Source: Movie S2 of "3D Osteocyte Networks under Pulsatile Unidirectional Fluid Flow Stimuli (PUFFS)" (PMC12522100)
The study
The authors build a three-chamber PDMS microfluidic chip, culture mouse osteocyte-like MLO-Y4 cells in collagen gel in the central chamber (chamber 2), and apply pulsed fluid flow through a side chamber (chamber 3) to study how the cell network responds to mechanical stimulation.

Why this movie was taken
It is a representative live calcium recording. Cells are loaded with Fluo-4 AM (green, brighter when calcium rises). The view is chamber 2, about 850 µm wide, separated from the side chambers by rows of posts. Fluorescence was imaged with a 10× objective in one plane about 100 µm above the glass. The standard protocol is about 40 s of baseline, about 60 s of flow pulses at 0.33 Hz, then about 30 s without flow, at 7 frames per second. The printed clock runs from 00:01 to 06:54; its units are not stated and do not clearly match that protocol. Culture day, prior daily stimulation and scale are not given for this file.

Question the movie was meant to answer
Does calcium signal in the embedded cells change during the recording, and if so, when, where and in which cells?

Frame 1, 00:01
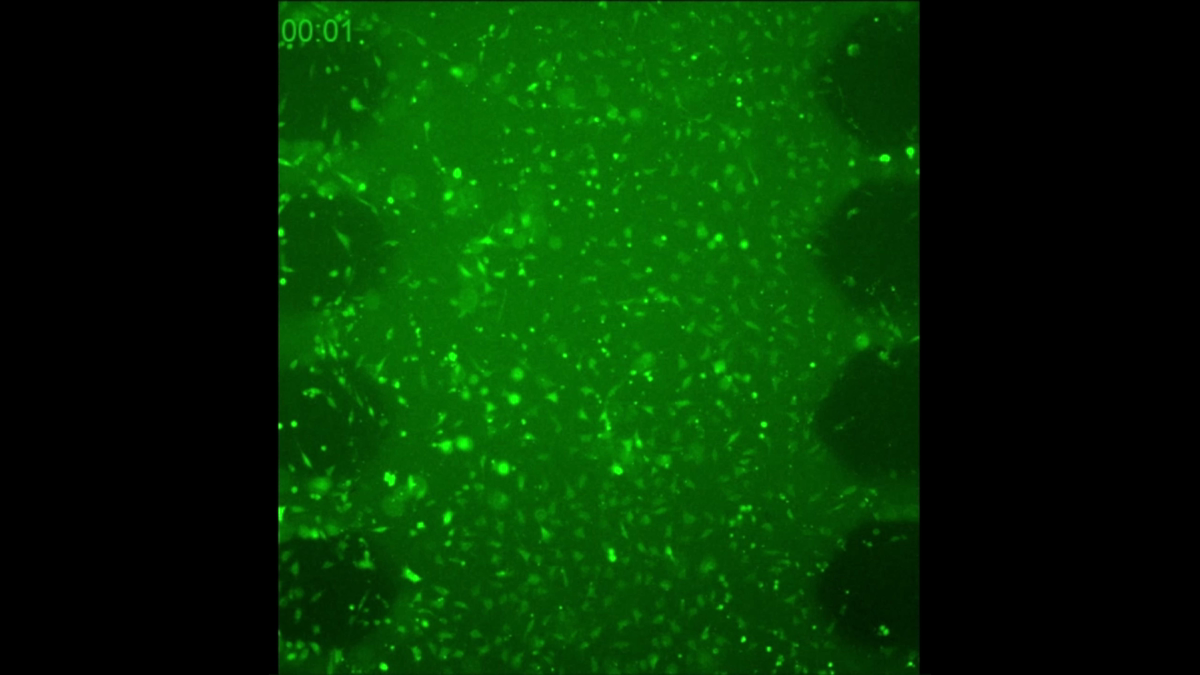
Mouse osteocyte-like MLO-Y4 cells sit in a collagen gel that stands in for bone matrix, held between two rows of posts whose gaps open toward the side chambers. In bone, osteocytes sense load as fluid pushed past their cell bodies and processes. In other work, such flow opens mechanosensitive channels such as Piezo1 and releases ATP, which drives calcium release from the ER through purinergic receptors and IP3, while connexin 43 channels help pass the signal between neighbours. Pulsed flow in one side chamber will test whether the embedded cells raise cytosolic calcium, which Fluo-4 would report as brightening.

The cells are presumably near rest now, before flow, although a single frame cannot show activity. Hundreds of cells hold dye, indicating widespread esterase activity and mostly intact membranes. Many are spindle-shaped or angular, so they have probably spread in the collagen, but processes and contacts are mostly unresolved, leaving network coupling unproven. Small round bright cells may be poorly spread, stressed or heavily loaded; broad soft discs are probably cells outside the focal plane. A few very bright cells and clusters stand out, but dye load and thickness could explain them as well as high calcium, so only change within each cell will be informative.

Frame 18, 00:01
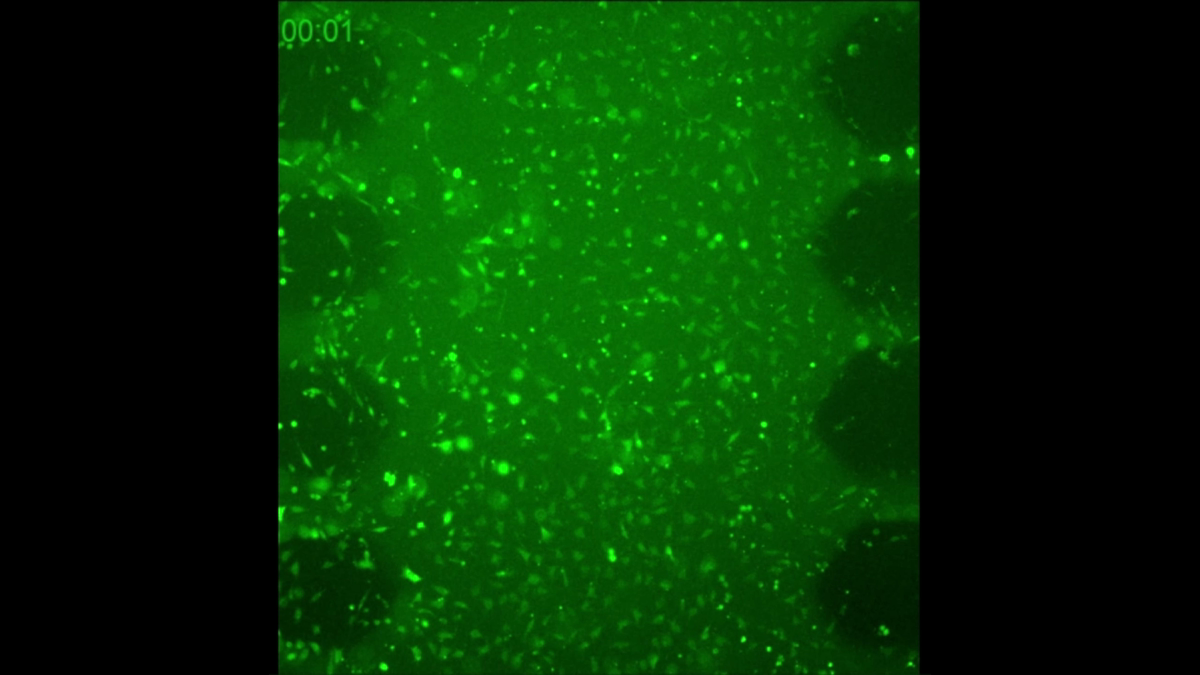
The osteocyte-like cells show no change in Fluo-4 signal here, but the clock stays at 00:01 and the same picture appears to be held on screen. The stretch therefore shows little about whether cytosolic calcium is steady or spiking. At rest, such cells generally keep calcium low by pumping it out across the plasma membrane and back into the ER.

The starting picture still sets a reference. Most spindle-shaped and angular cells are only modestly brighter than the haze of the gel, while a few compact cells and clusters are much brighter. Dye load, thickness or a sustained calcium elevation could explain those, so only later change within each cell can separate them. Cells also keep their positions, but a held picture cannot show whether flow is on or off.

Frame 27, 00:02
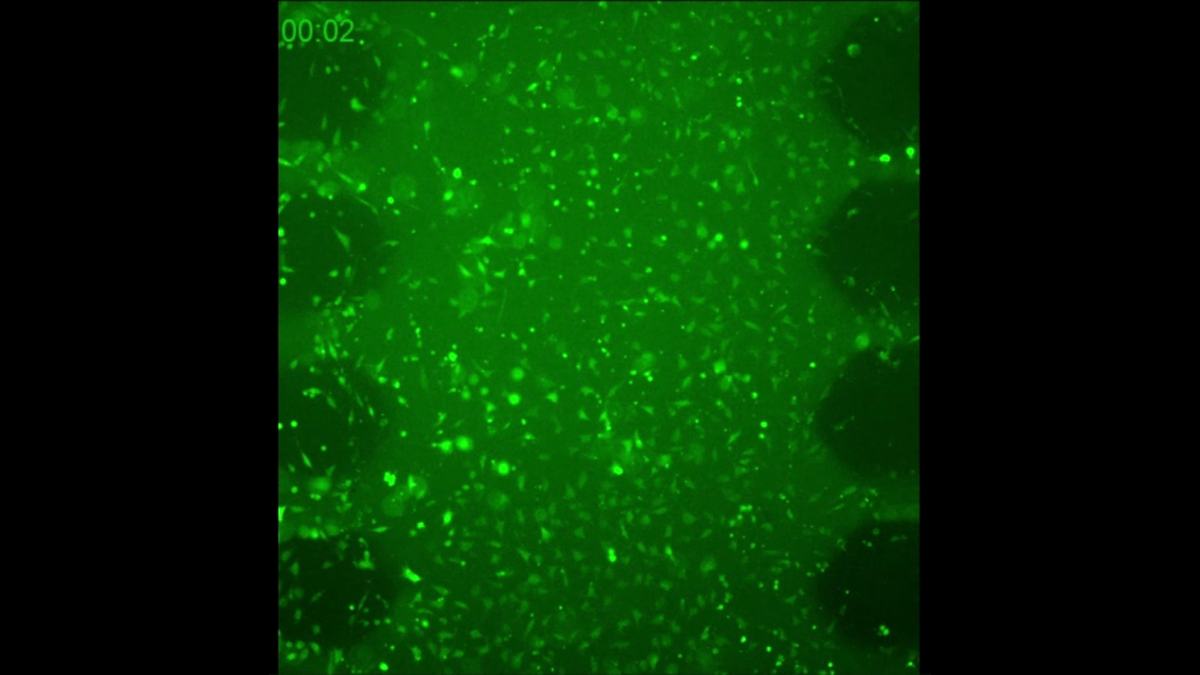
The osteocyte-like cells still hold cytosolic calcium steady as the clock reaches 00:02. No spindle-shaped, round or clustered cell shows a lasting rise or fall in Fluo-4 signal, and no brightening passes between neighbours. The group of spread cells left of centre, where close spacing might favour gap-junction or ATP signalling, also stays constant, so there is no sign of one cell recruiting others.

Fluo-4 follows calcium within a fraction of a second, so a large ER release during this stretch should have been visible. Small signals confined to thin processes could still be missed at this magnification. Calcium entry and leak are therefore probably balanced by pumping in most cells. The cells near the post gaps also keep their places and brightness, giving no visible sign that flow has begun, though weak flow through the gel need not move them.

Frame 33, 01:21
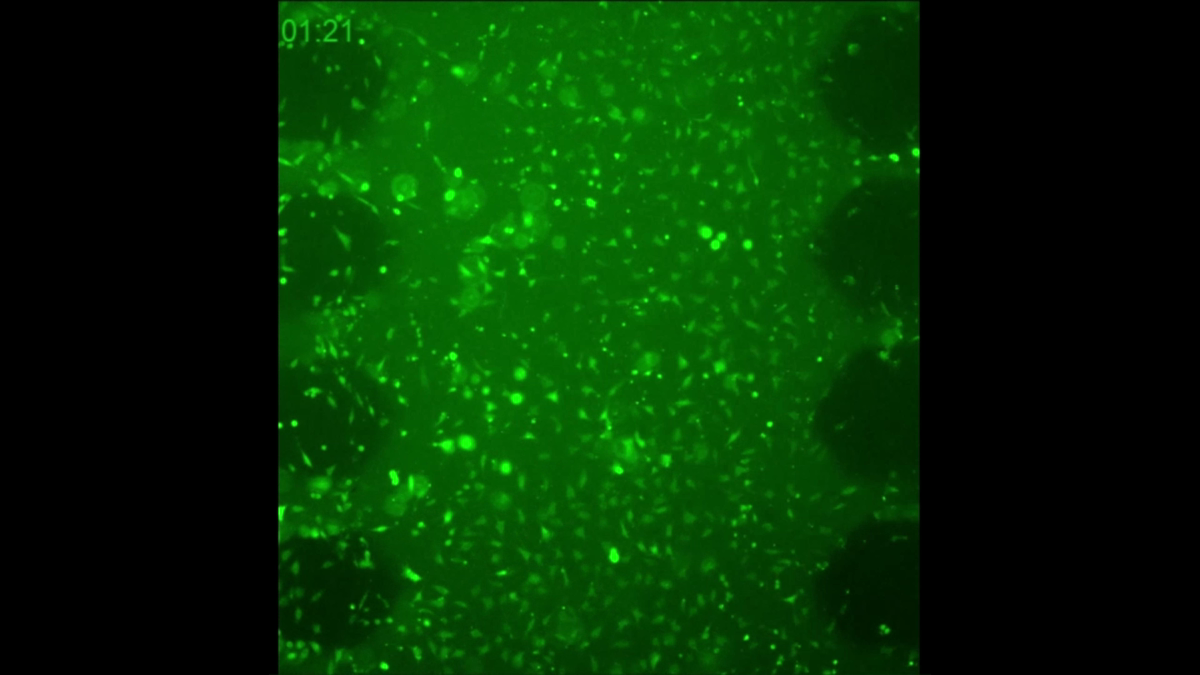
A scattered minority of the osteocyte-like cells brighten between 00:46 and 01:21, after holding steady until 00:46. The clearest are rounded cells in a tight group on the sparser side of the gel, one bright cell deeper in the gel, and several broad soft discs near the denser row of posts. About a quarter of focused cells gain more than a tenth and a similar share lose as much, so the typical cell is unchanged and no network-wide rise has begun.

Some of the gel has also moved toward the sparser posts. The tight rounded group shifts by roughly half a cell width and cells in one gap between those posts by nearly a full width, while most cells elsewhere move little or not at all. The collagen is therefore being strained unevenly, probably by flow or pressure. Such strain could open mechanosensitive channels: Piezo1 contributes much of the flow-evoked calcium rise in MLO-Y4 cells [PMC6779475]. However, it could also carry cells through the focal plane. In another gap a soft disc disappears as a second appears beside it while neighbours stay put, so these early gains mix calcium and focus.

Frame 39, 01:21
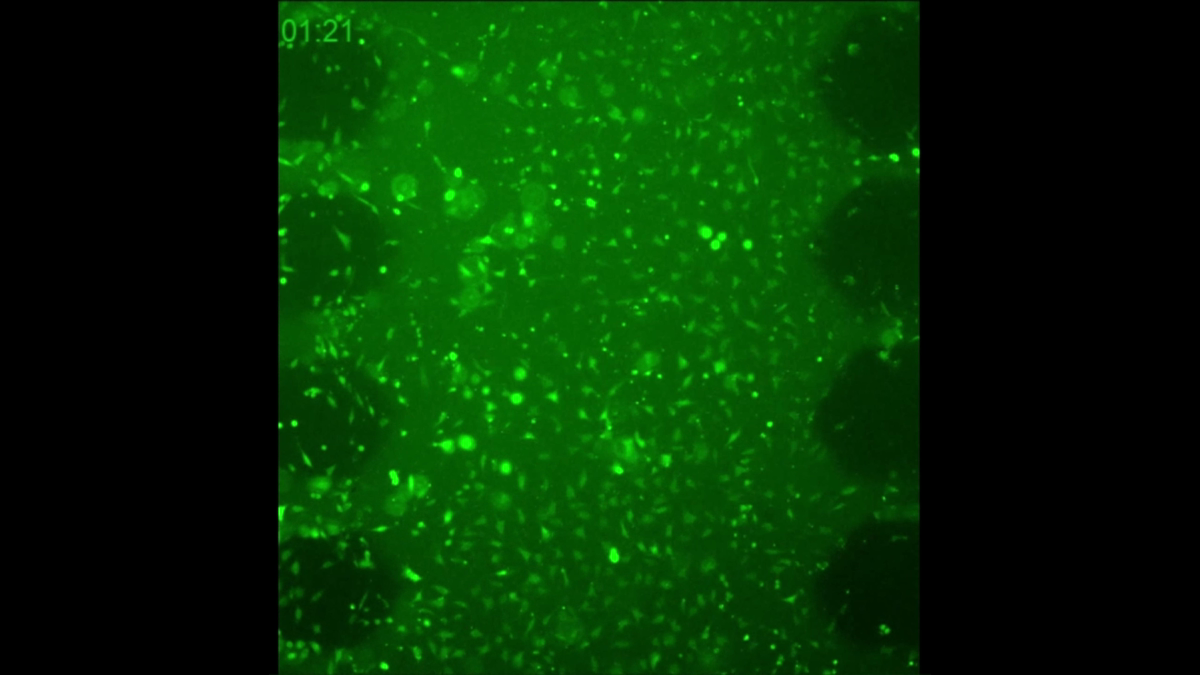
The osteocyte-like cells keep the pattern they had at the start of this interval: the tight group of rounded cells on the sparser side stays bright, the broad discs near the denser posts keep their glow, and the gel stays in its shifted position.

The clock has not advanced and the picture appears to be held, so this does not show that the bright cells are sustaining calcium through continued entry or store release, nor that their neighbours are silent. The strained gel may be one moment of a pulse or a lasting offset, and a pulse cycle of about 3 s would not be resolved. Whether the few bright cells recruit others through ATP or gap junctions can only be judged at the next new picture.

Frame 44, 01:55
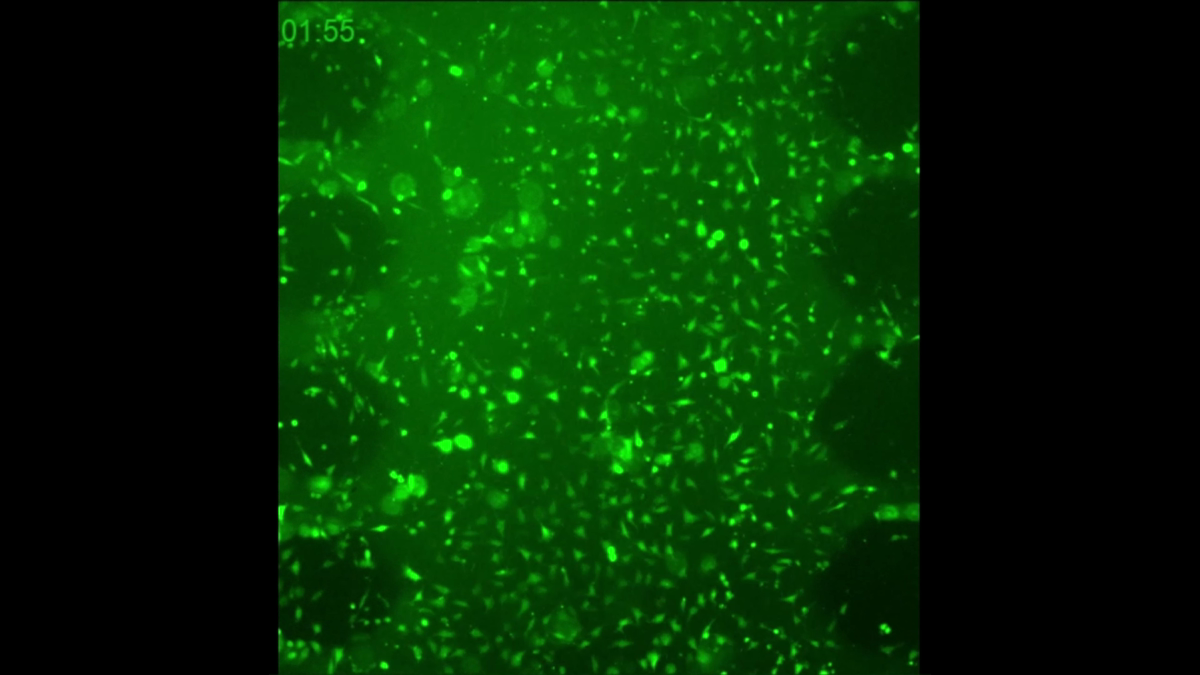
A calcium rise probably begins across the network, starting beside the sparser row of posts. In that third of the gel most cells, including spindle-shaped and angular ones that had stayed dim, more than double their Fluo-4 signal. Cells in the middle gain about a third on average, and cells by the denser posts do not yet change. Strain- or flow-gated entry through channels such as Piezo1, with ATP driving ER release, would be expected to act first nearest the stimulated boundary. In a later chip of the same design but with another osteocyte line, calcium activity under pulsed flow also fell with distance from the flow chamber [PMC13080768].

The tight rounded group moves back about half a cell width, largely reversing its earlier shift, so flow or pressure on the gel has changed. Outlines sharpen and the haze falls most on the sparser side, so better focus adds something. Focus alone is unlikely, because the cells keep nearly the same apparent size as their total signal rises, whereas defocused cells would shrink markedly as they sharpened. The members of the rounded group change differently, with some brightening and one losing signal. The front is caught in a single picture, so its speed is unknown.

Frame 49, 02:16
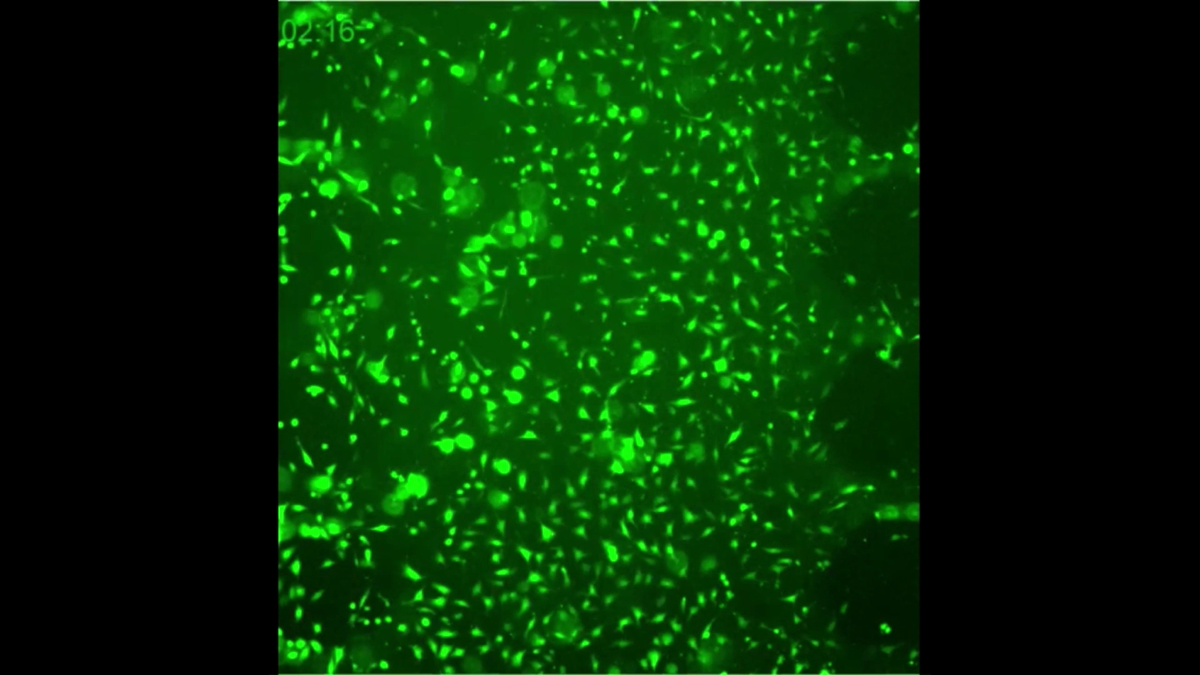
The brightening now spreads across the gel to the denser posts, as expected of a calcium response advancing through the osteocyte network. Cells in the middle reach about two and a half times their starting signal while the clock still reads 01:55, and cells at the denser posts, which had not responded, nearly double. By 02:16 the typical focused cell is about three times its starting level, or a little over twice at the denser posts, where rounded gap cells and spindle-shaped cells are still gaining. The sparser side, which rose first, adds little more.

This order fits strain- or flow-gated entry spreading with the stimulus, or released ATP and gap junctions passing it from cell to cell; the movie cannot separate these. The haze also falls and outlines sharpen further, so focus probably improves slightly. But cells barely move and their apparent size changes by only about a tenth, too little for refocusing to explain a threefold gain. Some bright cells saturate, so their true rise is larger than it looks.

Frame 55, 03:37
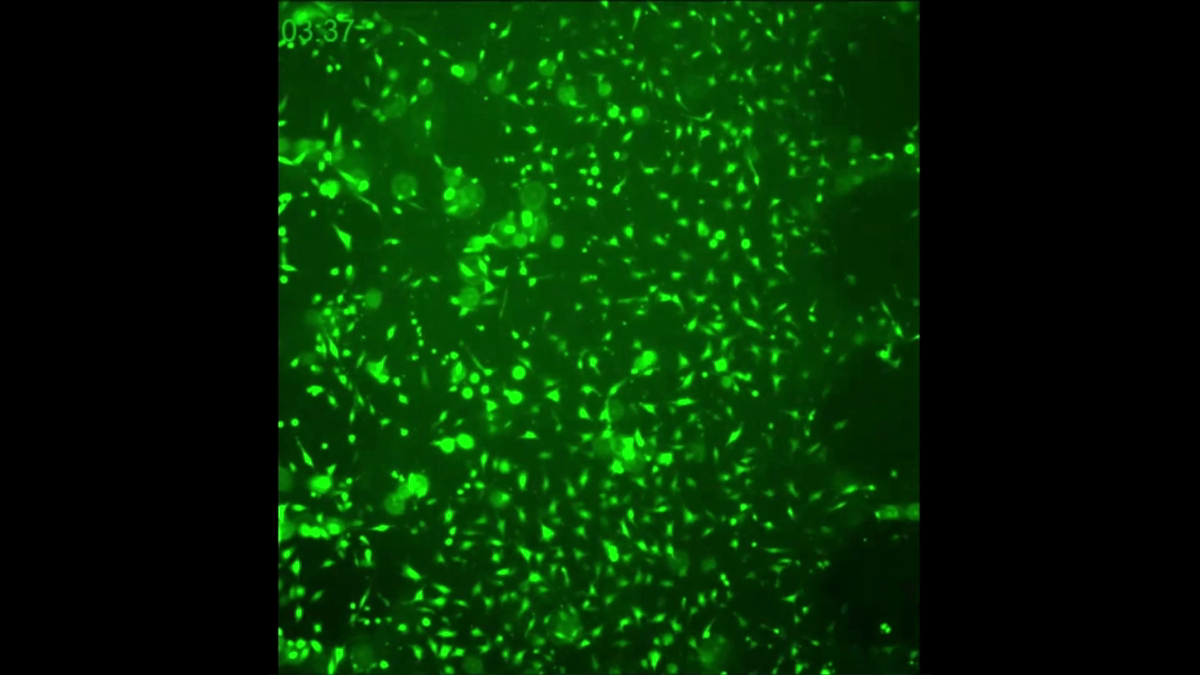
The calcium signal starts to fall first where it rose first. Between 02:16 and 03:37, cells bordering the sparser posts dim most, dropping from about three times to about two and a half times their starting signal on average, and a cell over one post nearly vanishes. Cells in the middle and at the denser posts mostly keep their raised signal, so the response is still high on the side reached last. A bright round cell below the middle of the gel drops sharply while spindle-shaped cells around it barely change.

Pumps returning calcium to the ER and out across the membrane, as entry or ATP release wanes, would give this order. Focus is a weaker explanation for the typical cell, because positions shift by only a fraction of a micrometre and apparent cell size is unchanged. Some soft discs fade too and the haze falls by about a tenth, so bleaching, dye loss or small depth changes may contribute. The recorded step hides any brief transients within it.

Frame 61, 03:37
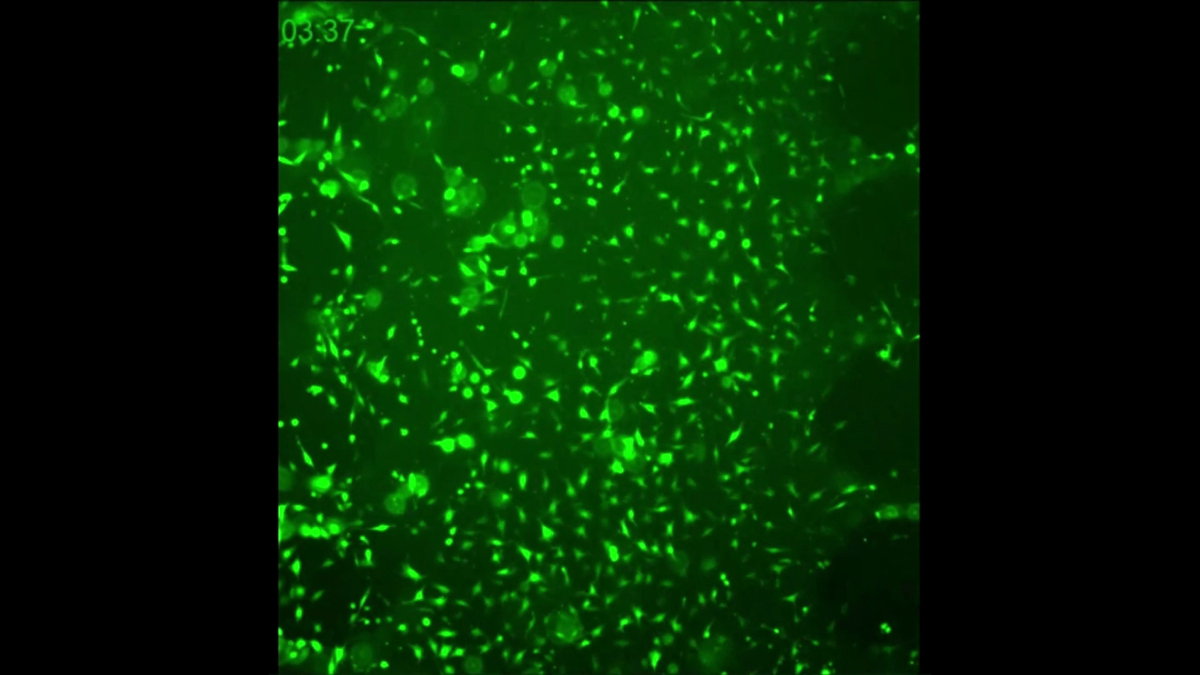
The calcium decline now spreads across the whole gel. In a late step more than half of the focused cells lose over a tenth of their Fluo-4 signal, with the largest drop in the middle: there the typical cell falls from about three times to a little over twice its starting level. Cells at the sparser posts continue down to just under twice, while cells at the denser posts, the last to rise, hold closest to their peak.

The fading includes sharply focused spindle-shaped and angular cells, not only soft discs, and their positions and apparent size do not change. That favours calcium being cleared by pumps across the network over a shift in depth. Individual cells still differ: a compact cell in the sparse upper region shrinks to a faint core, while some of the brightest round cells look unchanged, partly because they are saturated. The haze also falls somewhat, so bleaching or dye loss may add to the loss. The clock reading does not change at this step, so its duration is unknown.

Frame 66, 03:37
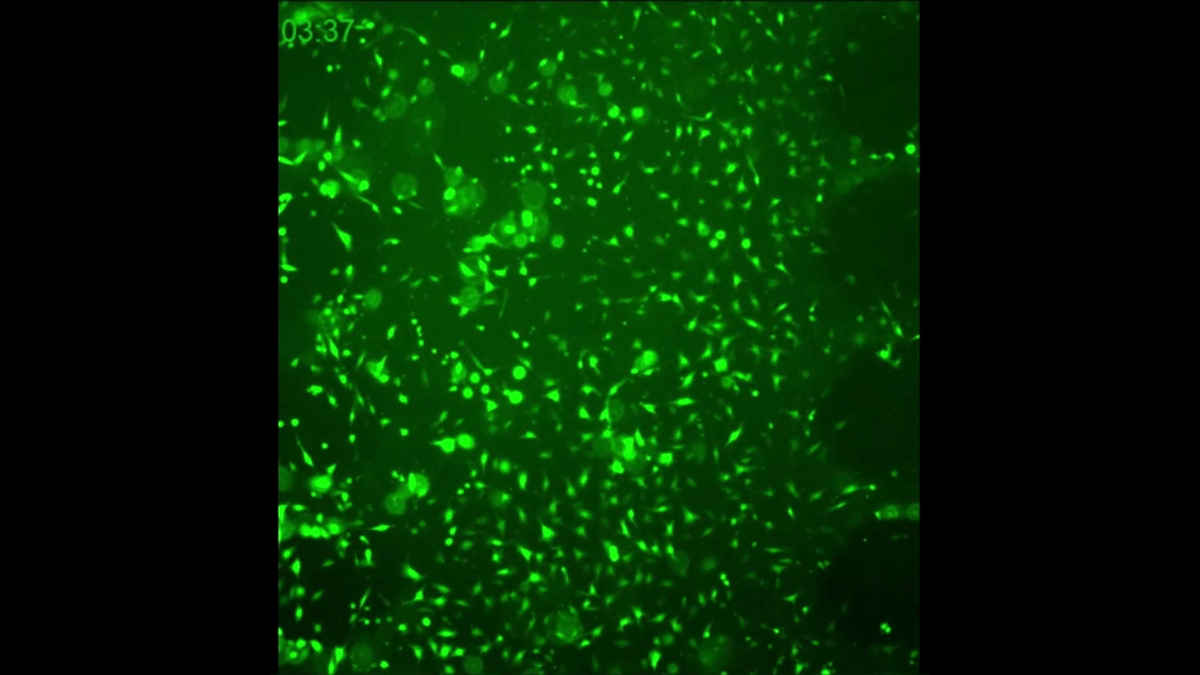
The osteocyte-like cells keep the partly fallen Fluo-4 signal of the last step: the tight rounded group, the bright pair beside it and the surrounding spindle cells all look the same, and positions and outlines are fixed.

The clock has not advanced and the picture appears to be held, so this pause does not show that the calcium decline has stopped or that entry and pumping have come into balance. Most cells in the picture are still well above their starting signal, so they have not yet recovered, and whether the fall continues can only be judged at the next new picture. Nothing here shows whether flow is on.

